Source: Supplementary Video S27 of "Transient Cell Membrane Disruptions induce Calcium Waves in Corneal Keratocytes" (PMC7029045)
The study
The authors use a multiphoton laser to make a small tear in the plasma membrane of a single corneal stromal cell (keratocyte), in culture or within tissue, and record calcium in that cell and its neighbours under different media and drugs.

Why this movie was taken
It belongs to a pair comparing human corneal rim tissue, ex vivo, in plain DMEM medium with tissue in DMEM plus the gap junction blocker 18α-GA. From file order this is probably the untreated DMEM control, but the frames carry no treatment label. Green is Cal-520-AM, a calcium dye that brightens when calcium rises. It is a single panel and a thin optical section (about 1.8 µm), 20x objective, nominally 50 scans at 1 per second. In tissue the 820 nm laser pulse (9 µm target region) was repeated after every 3 scans. The red arrow points to the targeted cell; the white circle is the authors' mark on another cell, used for a distance measurement. No scale bar or clock.

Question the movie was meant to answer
Does the calcium signal change in the targeted keratocyte or in other cells in the field, and if so where and when?

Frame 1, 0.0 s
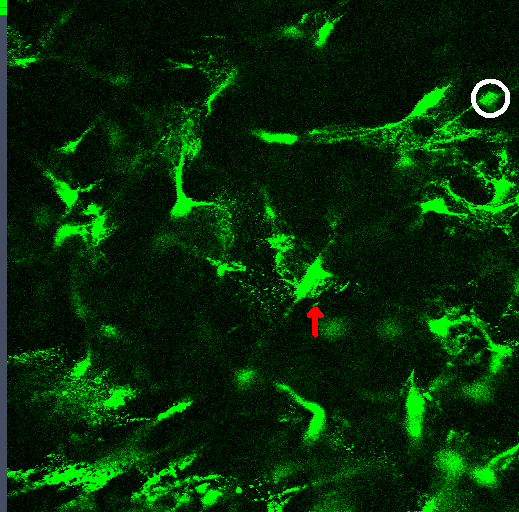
Keratocytes are the resident cells of the corneal stroma, lying flattened between collagen lamellae, which they maintain, and touching one another through long branching processes. In other work, gap junctions at these contacts pass small molecules and ions from cell to cell, so the population can act as a network. Resting keratocytes should hold cytosolic calcium far below the level outside, using membrane and ER pumps. A tear in the plasma membrane breaks that barrier: calcium should run in down its gradient, help trigger resealing, and perhaps signal to neighbours through gap junctions or released messengers such as ATP, which carries the calcium signal from wounded kidney epithelial (MDCK) cells to their neighbours [PMC5769656]. The laser tests whether damage to one cell is reported to others.

This frame gives the starting state, with no visible sign of injury. The targeted keratocyte has a compact, angular body with thin processes, one side reaching toward a stippled, branched structure that could be its own thin cytoplasm or a neighbour. Cells elsewhere are spindle-shaped or stellate, and the fainter, blurred ones, including the circled cell, probably lie partly outside the thin section. Cal-520 is already bright in many bodies, which reflects dye loading and thickness as well as calcium, so brightness alone does not mean activation. The targeted body looks near saturation, so a further rise there could be hidden; dimmer cells and processes should reveal changes better.

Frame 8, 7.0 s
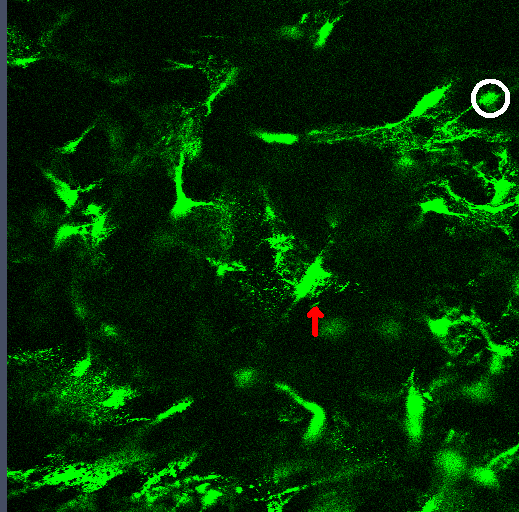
The keratocyte network stays near its starting calcium level over these seven seconds, with no visible wave leaving the targeted cell. The cell's thin processes and the faint sheet joining it to the stippled structure, where a rise should show despite the near-saturated body, hold an almost constant Cal-520 signal. The branched cells farther away change little. The circled cell brightens by a few percent, but it does so gradually from the first scans while some other untargeted cells fade by similar amounts, so a slow focus drift through the tissue is a likelier cause than a calcium response.

Margin marks at 0, 3 and 6 s suggest that up to three laser pulses have been delivered, but the frames do not show whether any tore the membrane. These pulses may have fallen short of breaching it, or calcium may have entered only briefly or inside the saturated body. Gap-junction or ATP signalling could also still lie ahead, so this quiet period does not show that the cells are uncoupled. It does provide a baseline for judging any later rise.

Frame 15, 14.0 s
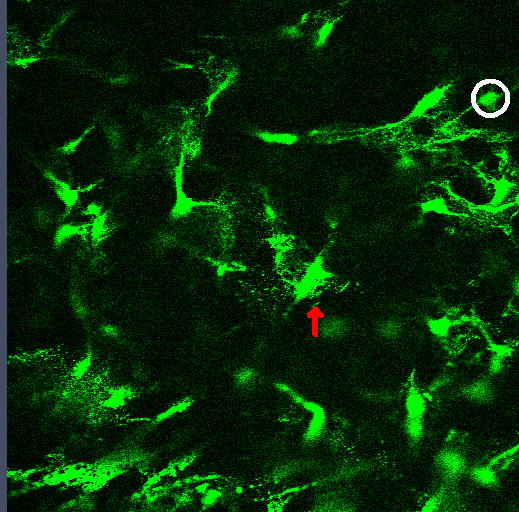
The keratocytes still show no clear calcium response, either in the targeted cell or in the network around it. The targeted cell's body remains near saturation, and its fine processes and far tip hold nearly the same Cal-520 signal. Only the thin rim around its body is slightly brighter at 13 and 14 s, by about 8%, a little more than the rims of untargeted cells vary, so a very small entry of calcium is possible but not secure. The circled cell continues its slow brightening without a break, as expected from focus drift, while other untargeted cells dim slightly.

Margin marks at 9 and 12 s fit the three-scan pulse schedule, so the laser was probably firing during this interval. If so, these pulses had probably not yet opened a tear large enough to flood the cell with calcium, although brief entry that pumps cleared, or a rise confined to the saturated body, remains possible. The cell has also kept its outline and dye, with no sign of the loss a large unsealed tear might cause. Without a clear rise at the source, the quiet neighbours still say nothing about coupling.

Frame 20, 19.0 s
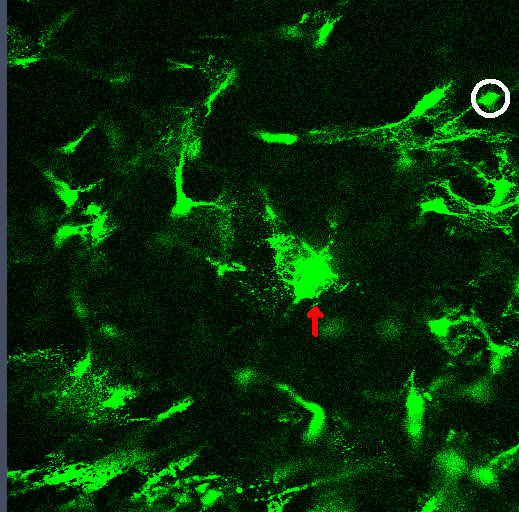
The targeted keratocyte's calcium now rises in two stages, most simply because successive laser pulses first weaken and then widely breach its membrane, letting calcium run in from the medium. After a margin mark at 15 s, Cal-520 in the thin rim around the body steps up by about a quarter at 16 s and holds there through 18 s, which fits a small or quickly closed tear. After the mark at 18 s the signal floods the body and the previously dim cytoplasm around it by the next scan at 19 s. That step may span more than a second of real time, because untargeted cells also shift most between a marked scan and the next, as if scanning paused for the pulse. Release from the ER may add to the entry, and the broader bright area probably reflects thin cytoplasm becoming visible, though swelling, leaking dye or out-of-focus glow could contribute.

The signal fills the gap toward the stippled structure and brightens its nearer branches, so that structure may be part of the same cell; a quickly coupled neighbour is also possible. The far tip has not yet changed. More distant cells show no clear response, and the circled cell gains only a few percent, close to its ongoing drift, but this is too early to rule out spread.

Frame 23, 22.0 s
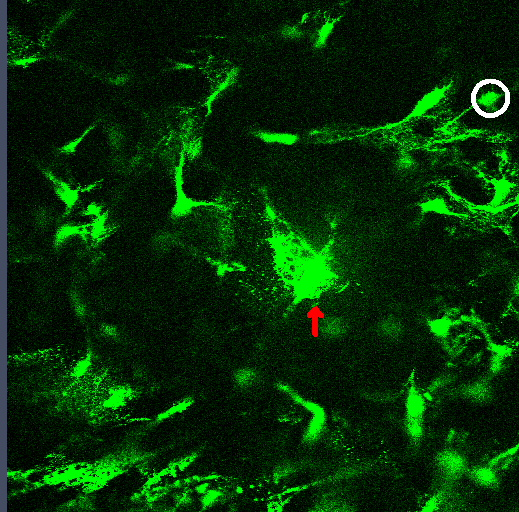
The targeted keratocyte's calcium rise is now travelling outward through its own thin cytoplasm, as expected when calcium entering at a wound diffuses past buffers and pumps, perhaps boosted by ER release. Cal-520 signal increases gradually to 21 s, then more strongly by 22 s in the branched sheet beside the body, its far edge and the short process at the opposite end; the tip beyond the far edge has brightened only slightly. A margin mark at 21 s suggests that another pulse added calcium or reopened the tear, and a probable scan pause around it may have given the signal extra time to spread.

This continuous filling strengthens the view that the stippled structure belongs to the targeted cell, though a tightly coupled neighbour is not excluded. The dark gaps within it may be organelles or spaces between branches. The wounded cell is also probably losing dye: a faint round haze that hugged the body at 19 s reaches nearly a cell length into the surrounding stroma by 22 s, on all sides and across spaces between cells, as the body's upper edge recedes slightly. Out-of-focus glow would not be expected to widen so much while the body is not growing, so dye escaping through the tear and binding the abundant calcium outside is the better reading. Beyond this haze, separate neighbours show no response of their own and the circled cell only continues its slow drift, so no intercellular wave is visible.

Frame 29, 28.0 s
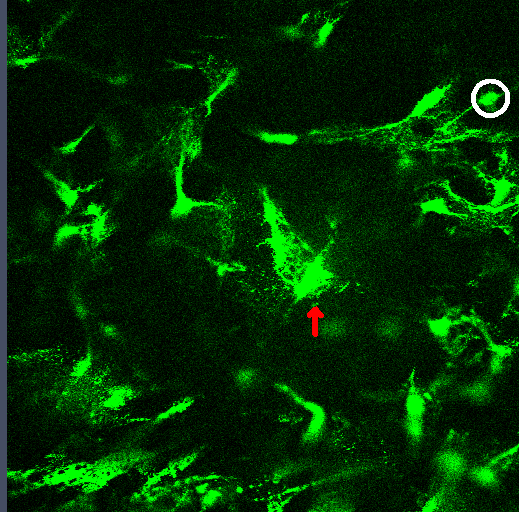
The targeted keratocyte's calcium signal is now redistributing: it falls around the wounded body but still climbs at the far end of the cell. After 22-23 s, Cal-520 retreats in steps from the cytoplasm around the body. Dark gaps widen between the body and the outer edge, and the short process at the near end fades, while the outer edge near the tip brightens strongly at 25 s and the tip itself at 28 s. Opposite changes at the two ends of one cell argue against a simple focus shift. Calcium, or calcium-bound dye, probably keeps diffusing into the tip, perhaps with ER release.

The haze in the stroma now behaves like a diffusing cloud: it fades next to the cell while still gaining, faintly, more than a cell length away. That makes dye loss through the tear very likely. The fading near the cell, despite margin marks at 24 and 27 s, suggests that the leak has slowed, through resealing or because less dye remains to escape. Cells of other kinds can close quickly; in wounded Dictyostelium, dye leakage stops within about 3.5 s [PMC4197445]. Pumping, dye loss and bleaching by repeated pulses would all dim the body, and this single-wavelength dye cannot separate them, so the decline is not proof of repair.

Separate neighbours show no step of their own and the circled cell only continues its slow brightening, so neither gap-junction nor ATP signalling has produced a clear response there.

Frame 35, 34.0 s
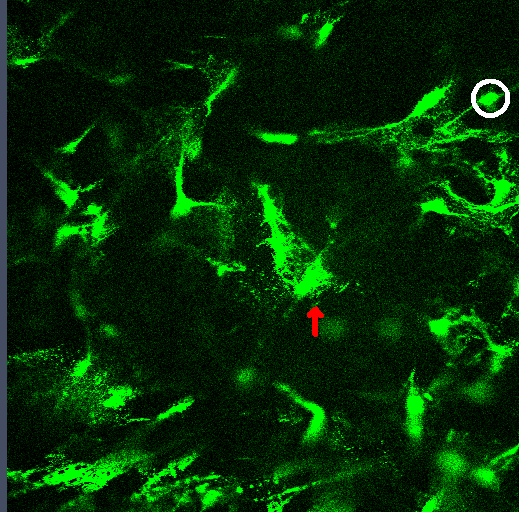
The targeted keratocyte's calcium signal continues to decline through the body and intervening sheet, while the outward spread keeps arriving at the far tip. From 28 to 34 s, Cal-520 retreats from the body's margins and the outer edge becomes a more ragged band. The thin process beside the body fades toward a string of dots. The tip, in contrast, fills out and a short extension there becomes visible, probably from calcium or calcium-bound dye still diffusing down the cell.

Margin marks at 30 and 33 s suggest two more pulses, yet neither is followed by a new flood like that at 19 s. By 34 s part of the body has dropped below its starting brightness. A fall in calcium to resting level would not by itself explain that, so lost or bleached dye has probably dimmed the wounded end. The surrounding haze has faded to less than half beside the cell while it stays broad farther out, as an old cloud thins by diffusion with little new dye added. A partly resealed membrane would fit, but so would a cell with less dye left to leak or little calcium gradient left to drive a flood.

Separate neighbours show no response and the circled cell keeps only its slow drift 15 s after the flood, making fast calcium spread to them less likely, though a slower messenger could still act.

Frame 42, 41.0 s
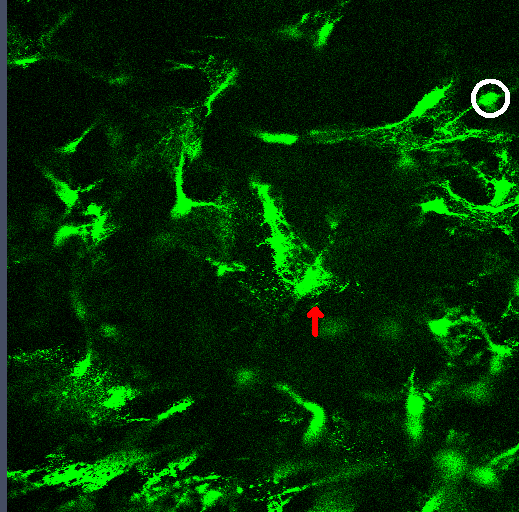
The targeted keratocyte is now in a slow decline, with no second calcium surge. From 34 to 41 s, Cal-520 signal retreats from the body's margins and the sheet beside it, leaving a finer network with wider dark gaps. The tip levels off at a high signal and its short extension becomes clearer, so the far end is holding or gaining signal as the wounded end loses it. More of the body now lies below its starting brightness, although its rim and the sheet remain above theirs.

Margin marks at 36 and 39 s suggest two more pulses, again without a flood. The cell may be pumping calcium out behind a partly resealed membrane, but lost or bleached dye could make it equally unresponsive. The fading haze around the cell and the retained tip argue against rapid dye loss from the whole cell now, though not against a slow leak or bleaching at the wounded end.

Separate neighbours vary only slightly with focus drift. The circled cell is now nearly a fifth brighter than at the start, but it has climbed gradually since the first scan, with no clear break at the injury, and some untargeted cells have brightened or dimmed comparably. At 22 s after the flood, the clear calcium response remains confined to the targeted cell and its connected sheet.

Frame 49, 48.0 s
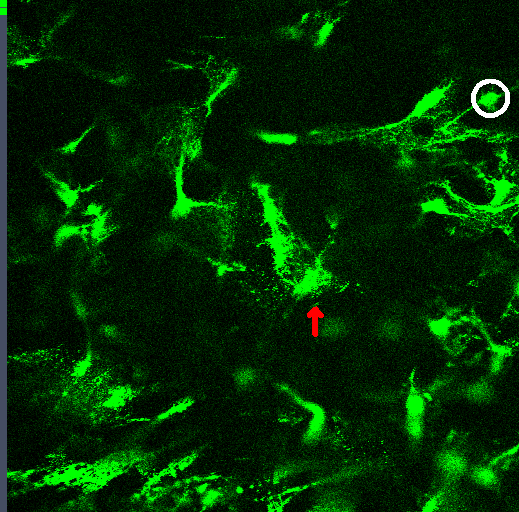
The targeted keratocyte has nearly levelled off after its calcium transient, except at the wounded body. From 41 to 48 s, Cal-520 signal falls only slightly in the mesh between the body and outer edge, and the outer band and far tip stay bright. The body keeps losing a little signal and is now clearly more mottled and dimmer than before injury. Some of the small changes could be focus drift, because processes of distant, untargeted cells also look slightly different.

Margin marks at 42, 45 and 48 s suggest further pulses. No flood follows the first two, and the third is too recent to judge. The slow decline in the sheet fits pumps nearly balancing any residual leak, perhaps behind a partly resealed membrane. The body's continued fall, at the end that the laser keeps hitting, fits local bleaching or a slow leak, so repair remains unproven.

Separate neighbours show no response 29 s after the flood, and the circled cell's slow brightening continues without a break. Within this section and time window, the clear response stays within the targeted cell and its connected sheet. This does not show that the keratocytes lack gap junctions: the signal may have been too weak, slow or out of plane to detect.

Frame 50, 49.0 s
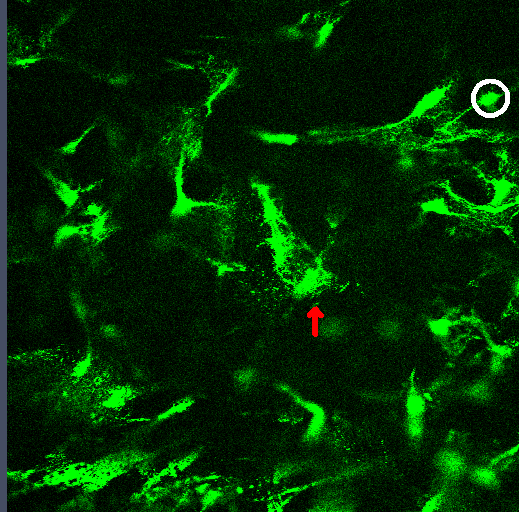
The targeted keratocyte shows no new calcium surge in this last scan, although the 48 s margin mark suggests a pulse had just been delivered. After the 18 s mark, the flood appeared by the next scan, so its absence here indicates that this pulse did not repeat that response. Much of the body is now below saturation and should have revealed one. Cal-520 signal in the mesh and body looks slightly thinner, but processes of untargeted cells also change slightly, so scan noise or a small focus shift could contribute.

The recording therefore ends with the cell still holding dye and signal in its outer band and tip, 30 s after the flood, while its body is dimmer than before injury. That fits a transient brought down by pumping and perhaps partial resealing, with dye lost to the medium or bleached at the wounded end. Separate neighbours never show a clear rise. The circled cell ends about a fifth brighter, but by a gradual climb that began well before the injury, so spread beyond the targeted cell and its connected sheet is not demonstrated here, and coupling itself remains untested.

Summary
Keratocytes keep cytosolic calcium low behind the plasma membrane, so a tear should let calcium run in, help trigger resealing and possibly alert connected cells. Here the targeted keratocyte stayed near baseline through about 14 s, despite presumed earlier laser pulses. Cal-520 signal around its body rose by about a quarter at 16 s, after a margin mark at 15 s, then flooded the visible cytoplasm at 19 s, after the mark at 18 s, most simply because calcium entered through a small and then a larger tear, perhaps with ER release. The signal spread along a connected sheet by 22 s and reached the far tip by 28 s, while it was already falling around the body. Meanwhile a round haze spread more than a cell length through the stroma and faded, very likely dye that escaped through the tear. Decline slowed by 41 to 49 s without a second flood. Pumping and partial resealing could explain this, but the body ended dimmer than at the start, so dye loss or bleaching contributed. No separate neighbour showed a clear response.

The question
Yes, calcium signal changes in the targeted keratocyte: a small step at 16 s, a flood at 19 s, spread by 22 s, then fading near the body while the far tip stays above its starting level (28, 41 and 49 s). No separate cell shows a clear step after injury. The circled cell does brighten by about a fifth, but gradually from the first scan, as some cells brighten and others dim with focus drift. In companion tissue recordings the authors use the circle for the farthest affected cell, so they may count it as responding; in one of these (Video S13, DMEM) the circled cell jumped by about 80% when its source cell responded, unlike here. The movie answers the question partly: saturation hides changes in bright bodies, the thin section misses much of the tissue, and the connected sheet might belong to a coupled neighbour. Real time may run longer than the nominal seconds, because scanning seems to pause for each pulse. The frames carry no treatment label, so the role of gap junctions cannot be judged from this movie.

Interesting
The targeted keratocyte responded in two stages, weakly at 16 s and fully at 19 s, after several presumed pulses with little effect. Damage may accumulate until the membrane fails, or early tears may have been small enough to close. The graded onset is clear, its cause uncertain; varying pulse number and energy while tracking entry of a membrane-impermeant dye would test this.

A round haze grew around the wounded cell, then faded close by while still gaining farther out. That is how a released cloud of dye should diffuse, and it suggests that most escape happened early, although pulses continued. I am fairly confident of leakage, but not whether it slowed by resealing or by loss of dye. The far tip kept its gain while the body fell below its starting signal; a ratiometric calcium indicator plus a calcium-insensitive cytoplasmic dye would separate calcium clearance from dye loss.

The sheet filled smoothly, then reappeared as a mesh with dark gaps. It is probably one cell's thin cytoplasm around organelles or between branches, but a tightly coupled neighbour remains possible. A membrane label with three-dimensional imaging, then wounding with gap junctions blocked, would help decide.

